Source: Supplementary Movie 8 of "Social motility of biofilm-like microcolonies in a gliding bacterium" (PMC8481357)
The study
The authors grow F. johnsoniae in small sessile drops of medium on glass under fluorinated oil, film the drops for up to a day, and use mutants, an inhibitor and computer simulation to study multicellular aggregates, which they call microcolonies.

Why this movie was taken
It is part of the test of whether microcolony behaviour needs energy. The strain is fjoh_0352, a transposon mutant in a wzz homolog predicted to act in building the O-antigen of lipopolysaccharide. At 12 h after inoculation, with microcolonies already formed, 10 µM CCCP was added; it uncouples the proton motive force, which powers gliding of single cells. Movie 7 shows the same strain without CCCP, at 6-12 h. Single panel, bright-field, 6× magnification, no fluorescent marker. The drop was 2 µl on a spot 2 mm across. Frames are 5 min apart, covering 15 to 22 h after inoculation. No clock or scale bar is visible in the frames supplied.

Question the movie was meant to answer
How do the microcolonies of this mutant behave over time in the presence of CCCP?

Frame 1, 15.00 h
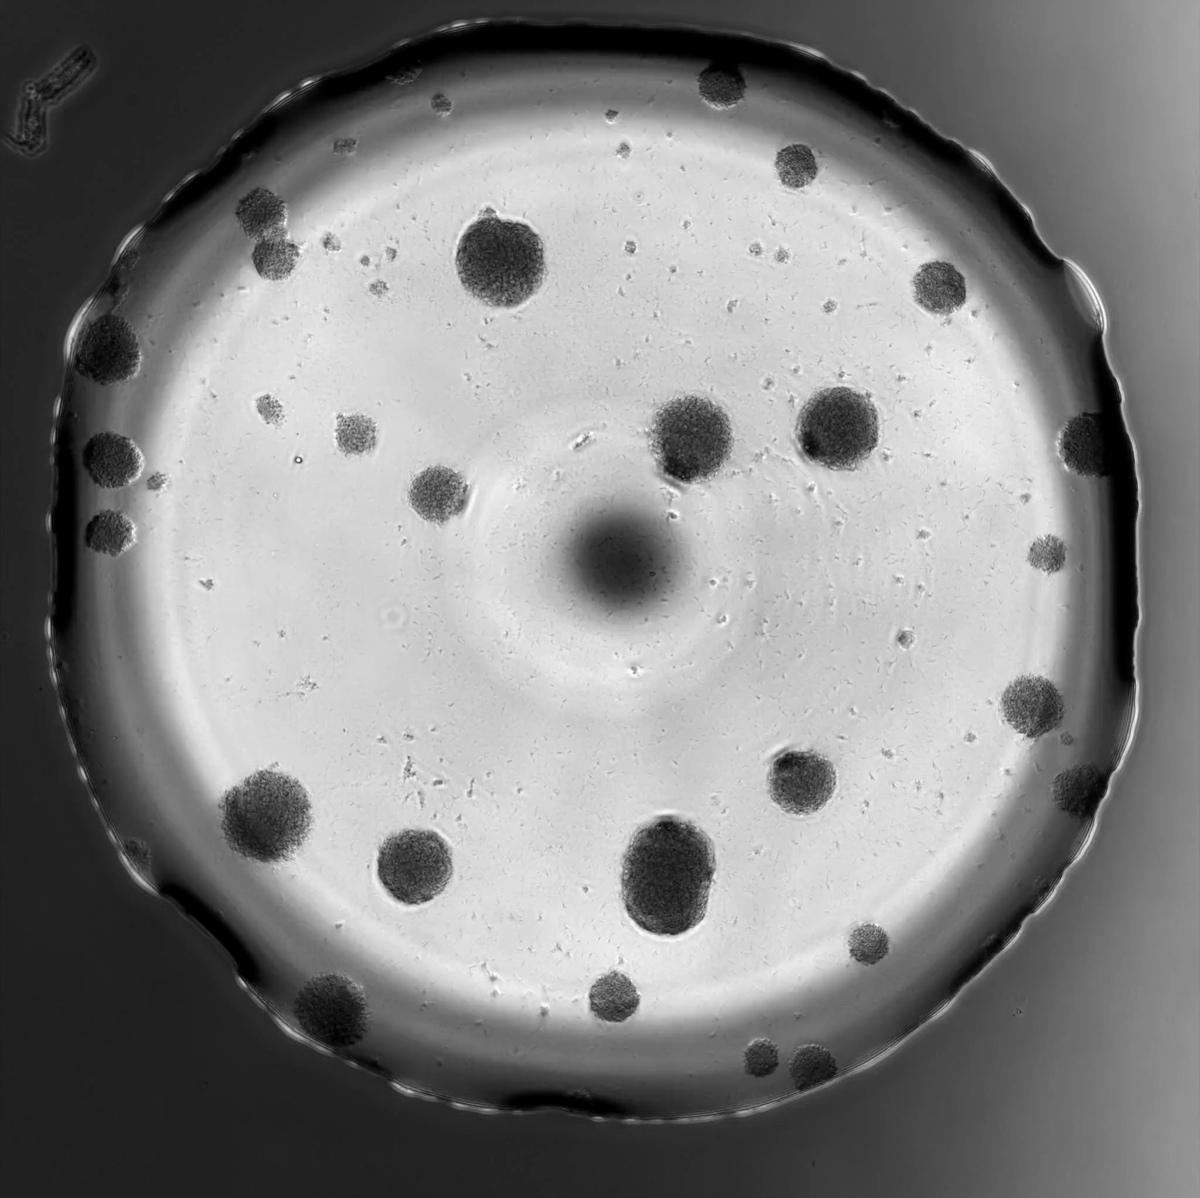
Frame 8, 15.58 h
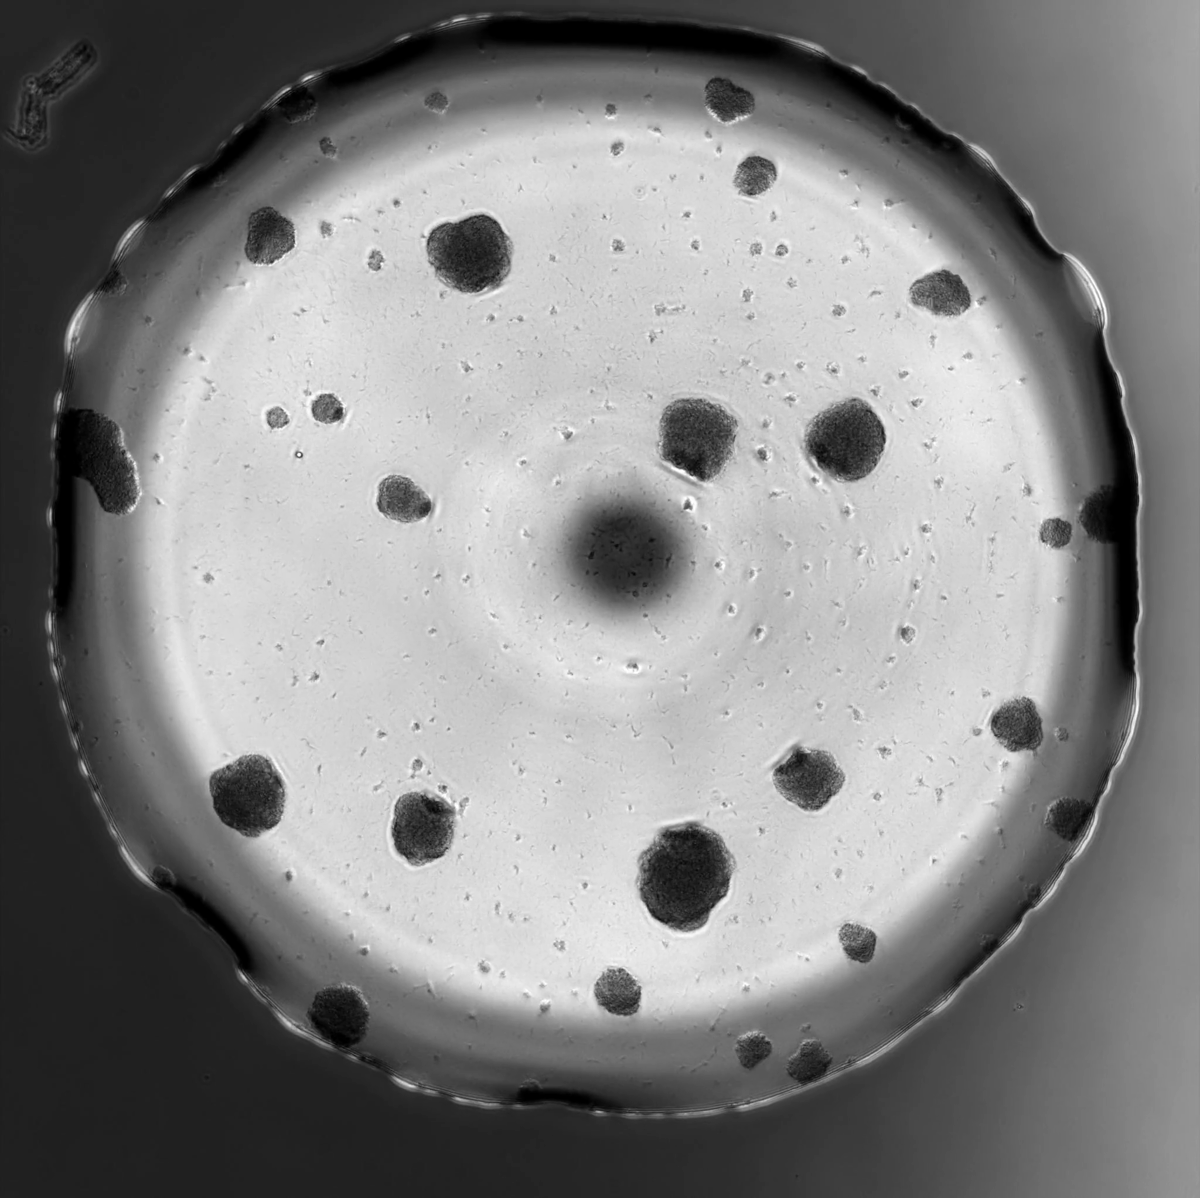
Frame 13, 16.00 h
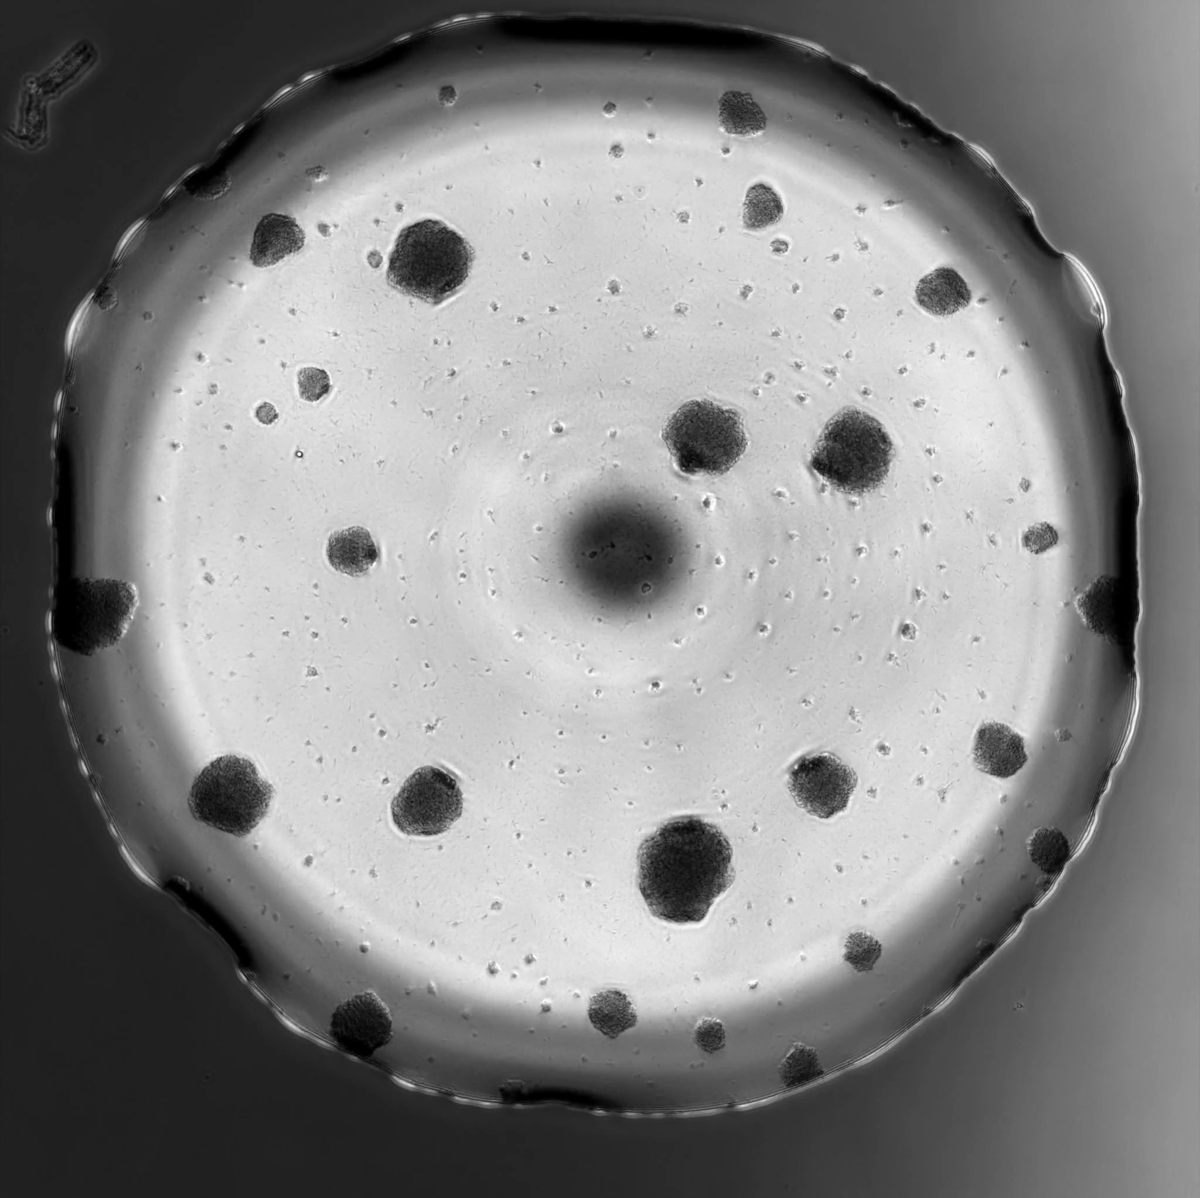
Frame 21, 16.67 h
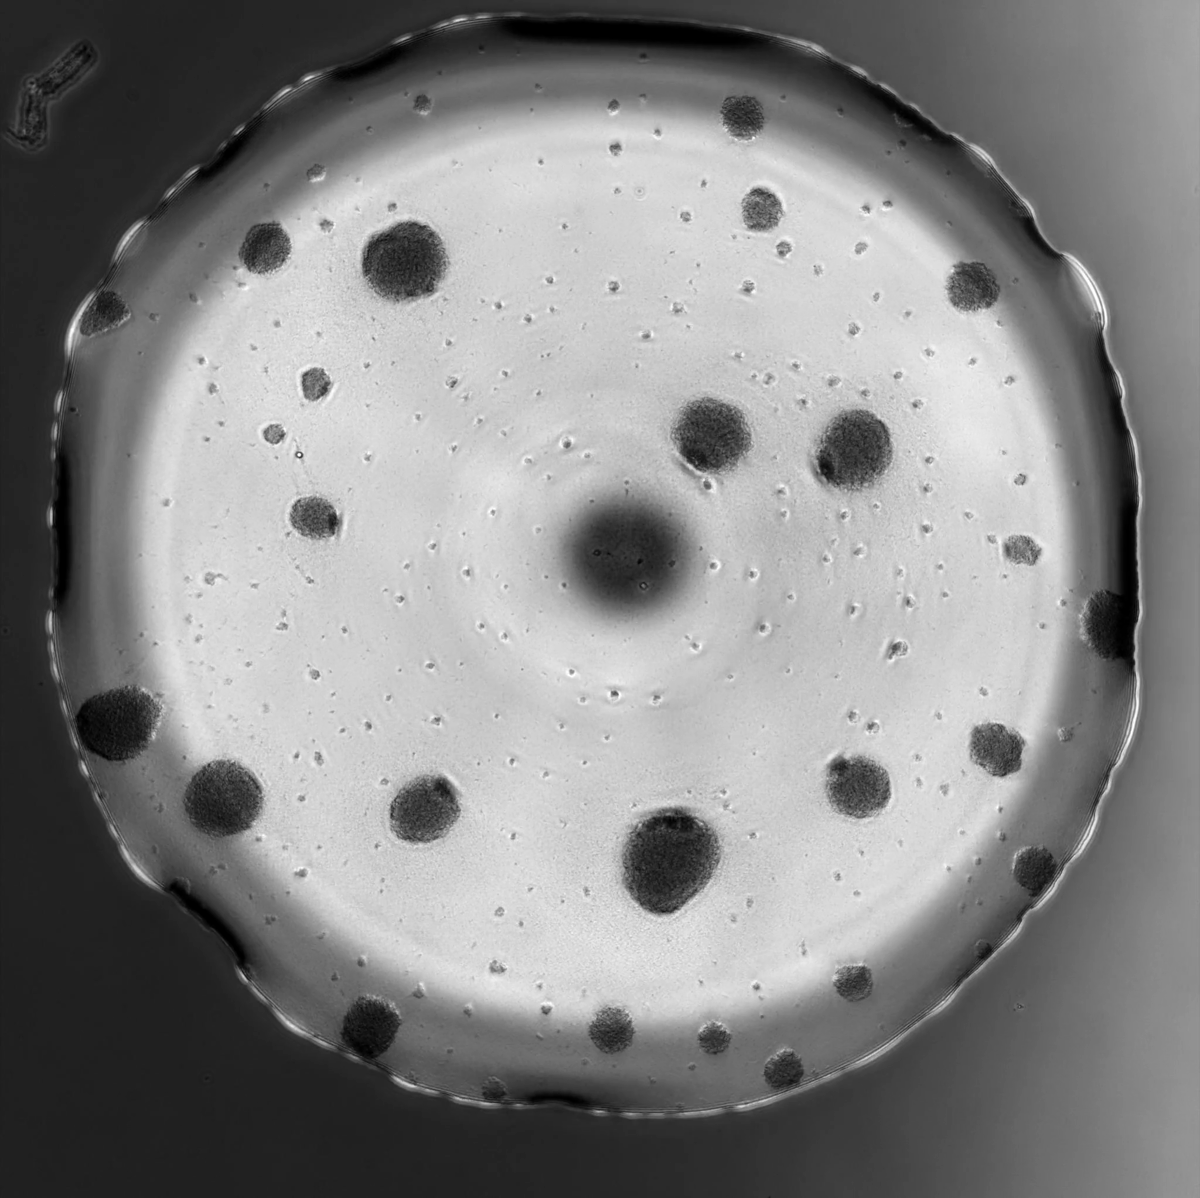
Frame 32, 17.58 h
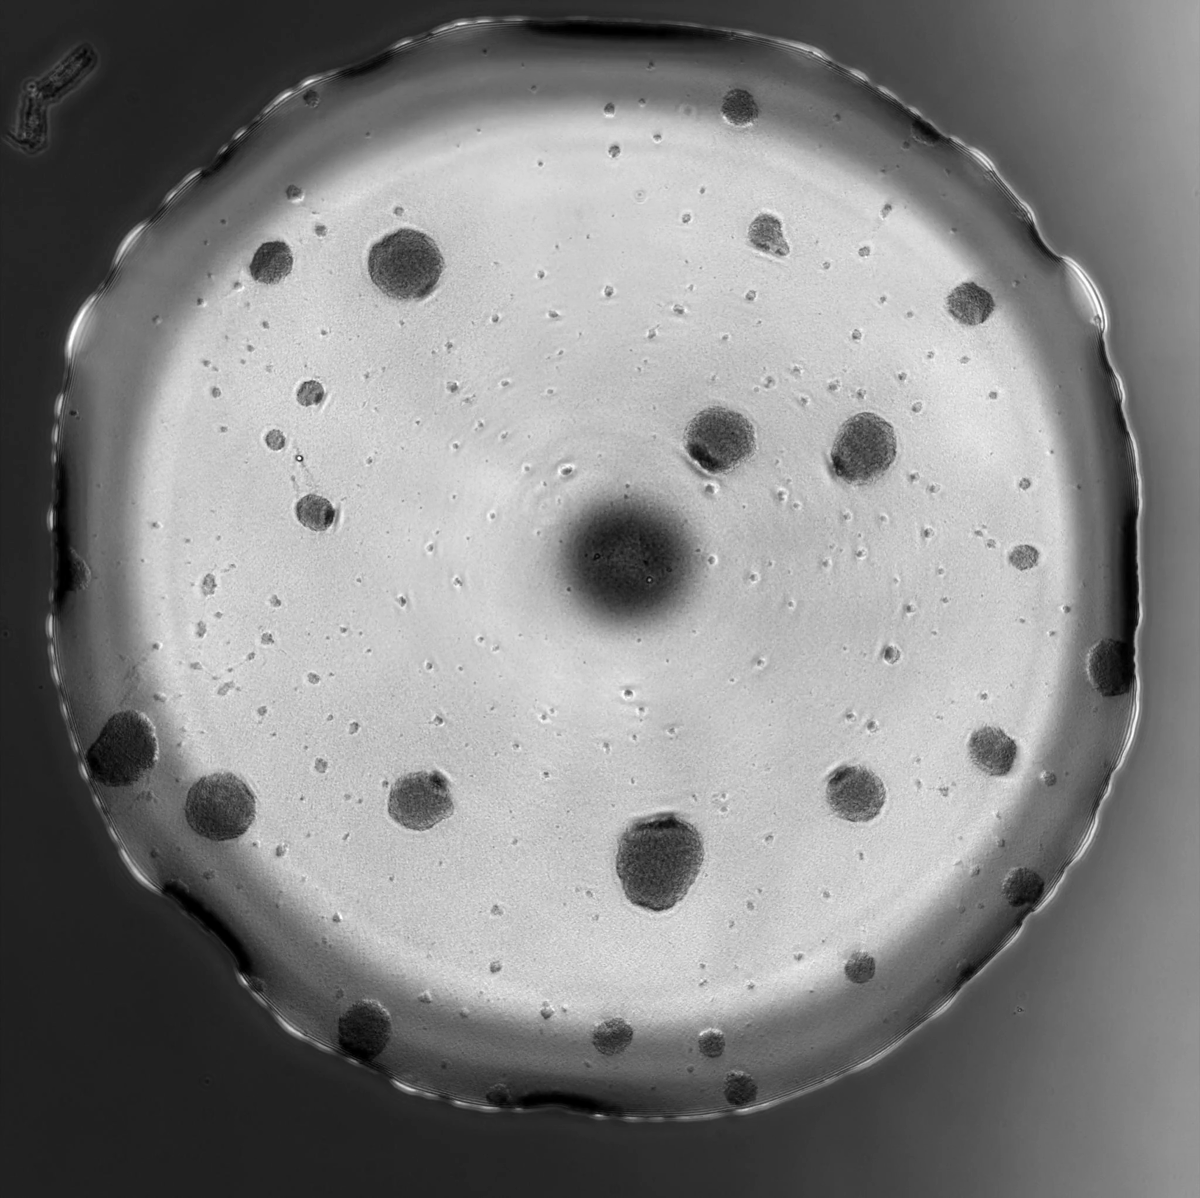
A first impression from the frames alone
Microcolonies change from droplet-like to shape-frozen at about 16.7-17 h. Seen: before about 16.6 h bodies fuse on contact, pull together and round up within tens of minutes. The large oval changes from elongated to rounder to pear-shaped in under two hours. From about 17 h the same oval keeps a flat-topped, tapered outline for five hours, the lobed aggregate keeps its lobes and the faceted one its facets, and bodies that come to rest almost touching do not merge. Passive surface tension from adhesion would keep rounding these shapes. Inference: rounding needs cells that rearrange actively, or the matrix sets. The arrest of rounding may report internal cell movement better than travel of the whole body does.

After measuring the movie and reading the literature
Ageing bacterial clumps stop fusing and rounding
In one drop treated with an energy poison, clumps of a gliding bacterium that had been fusing and rounding up locked into their shapes at about 17-18 hours, but clumps in an untreated drop also slowed over those hours, so the poison may not be the main cause.

What could not be tested comes first. No untreated bodies clearly touched after 17.2 h, so whether they would still have rounded is unknown. The outline measure in untreated drops did not fall. No cells were tracked. Each condition is one drop.

In the treated drop, the colonies at first behave like slow, lumpy droplets. Two of two early fusions followed by eye ended in a compact or rounder body; the clearer one was a block within 20 min and round by 16.6 h. Then this stops. Median outline change over 30 min falls from about 0.09 at 15-15.7 h to near 0.03 from 18 h, and the large oval holds an aspect ratio of 1.20-1.22. The one clear late contact touches at 17.42 h, smooths a little for half an hour, then keeps its neck to 22 h, ending more indented. The arrest is gradual, about 16.5-18 h. Drift, repeated frames and contrast loss do not explain it.

Is this the uncoupler? Partly, perhaps. In the untreated mutant, travel also falls, from 34 px per half hour at 15 h to 6 px at 17 h and 3.8 px at 18 h, with similar lightening. One pair touching at about 15.1 h fused and nearly rounded; two later near pairs did not fuse, although a rim pair did at about 16.7 h. Against a pure age effect, drift-corrected motion shows the untreated drop lagging by about an hour and remaining faster (7.6 px at 17.7 h against 2.8 px at 17.5 h). Wild type in CCCP hardly moves at 15 h while untreated wild type does. I put an age-linked shutdown hastened by CCCP at about even odds.

Why rounding stops is inference. Speckle inside treated colonies becomes static between 17.25 and 18.75 h, which leans towards loss of cell movement, but rotation was not corrected and background correlation varies.

The paper already shows this body as its example of colonies frozen by CCCP before merging, suggests that merging may need PMF, and says that colonies stop and disperse after 15 h. What I did not find in the parts read is that the pair met over five hours after dosing, while untreated mutant colonies were slowing as well. The Supplementary Information was not opened. This is a caution about one example, not a new phenomenon.

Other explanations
1. Delayed CCCP effect (the paper's reading). About 33% as main cause. For: WT + CCCP barely moves at 15 h (median 1.2 px/30 min, 33 bodies) while untreated WT moves 7.1 px (53 bodies); the treated mutant arrests about an hour earlier and lower than the untreated one. Against: treated mutant bodies kept moving and fusing until about 17 h, 5 h after dosing, and the untreated mutant was slowing over the same hours.
2. Matrix setting while cells still move. About 11%. For: colonies contain EPS cores (paper). Against: interior texture becomes static over 17.25-18.75 h, but this test is weak: about 1.8 um pixels, 5 min frames, rotation uncorrected, background correlation also varies.
3. Pinning to glass or rim. About 5%. Many bodies become stationary at the same time as shapes hold, so the two cannot be separated for interior bodies; a rim body slides to about 18.2 h.
4. Imaging artefact. About 1%. Against: a check, and contrast loss should raise apparent shape change.

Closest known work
Nearest, and the only one opened: PMC8481357 (source). Same: the same lobed body is shown frozen, with a PMF-dependent merging explanation, and late stopping of untreated colonies is stated. Left as new: the contact time, the shape and texture time courses, and the point that untreated mutant colonies are also slowing then, which qualifies the figure's example.
Not opened, openings seen in search only: PMC3691265 (gonococcal pilus motor speed depends on PMF, uncouplers used; not rounding); PMC6224386 and PMC8132470 (pilus forces and a model of Neisseria aggregate dynamics; different motor); PMC8445170 (meningococcal microcolony dispersal, cell density and pilus retraction); PMC7918930 and PMC8444969 (F. johnsoniae biofilm structure and secretion).

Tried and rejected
First segmentation gave no bodies because hole-filling filled the drop; an earlier script gave no output; fixed in a check. Rim bodies could not be segmented. Relative areas printed as nan; individual track areas used instead. Movie 4 raw outline change peaks at 0.28 at 17.7 h, against the arrest reading; shrinkage and poor segmentation of dark caps are likely but unproven causes. Movie 4 values before 15.2 h in a check have n = 1-2, so a check was used for early speed. Movie 6 raw outline change starts high (0.171 at 15 h) and falls to 0.05 by 16.5 h even though bodies hardly move, so travel and outline are not fully coupled there. Untreated texture correlation starts high (0.82 at 12 h), perhaps from fixed radial shading, and is not a usable motion control.

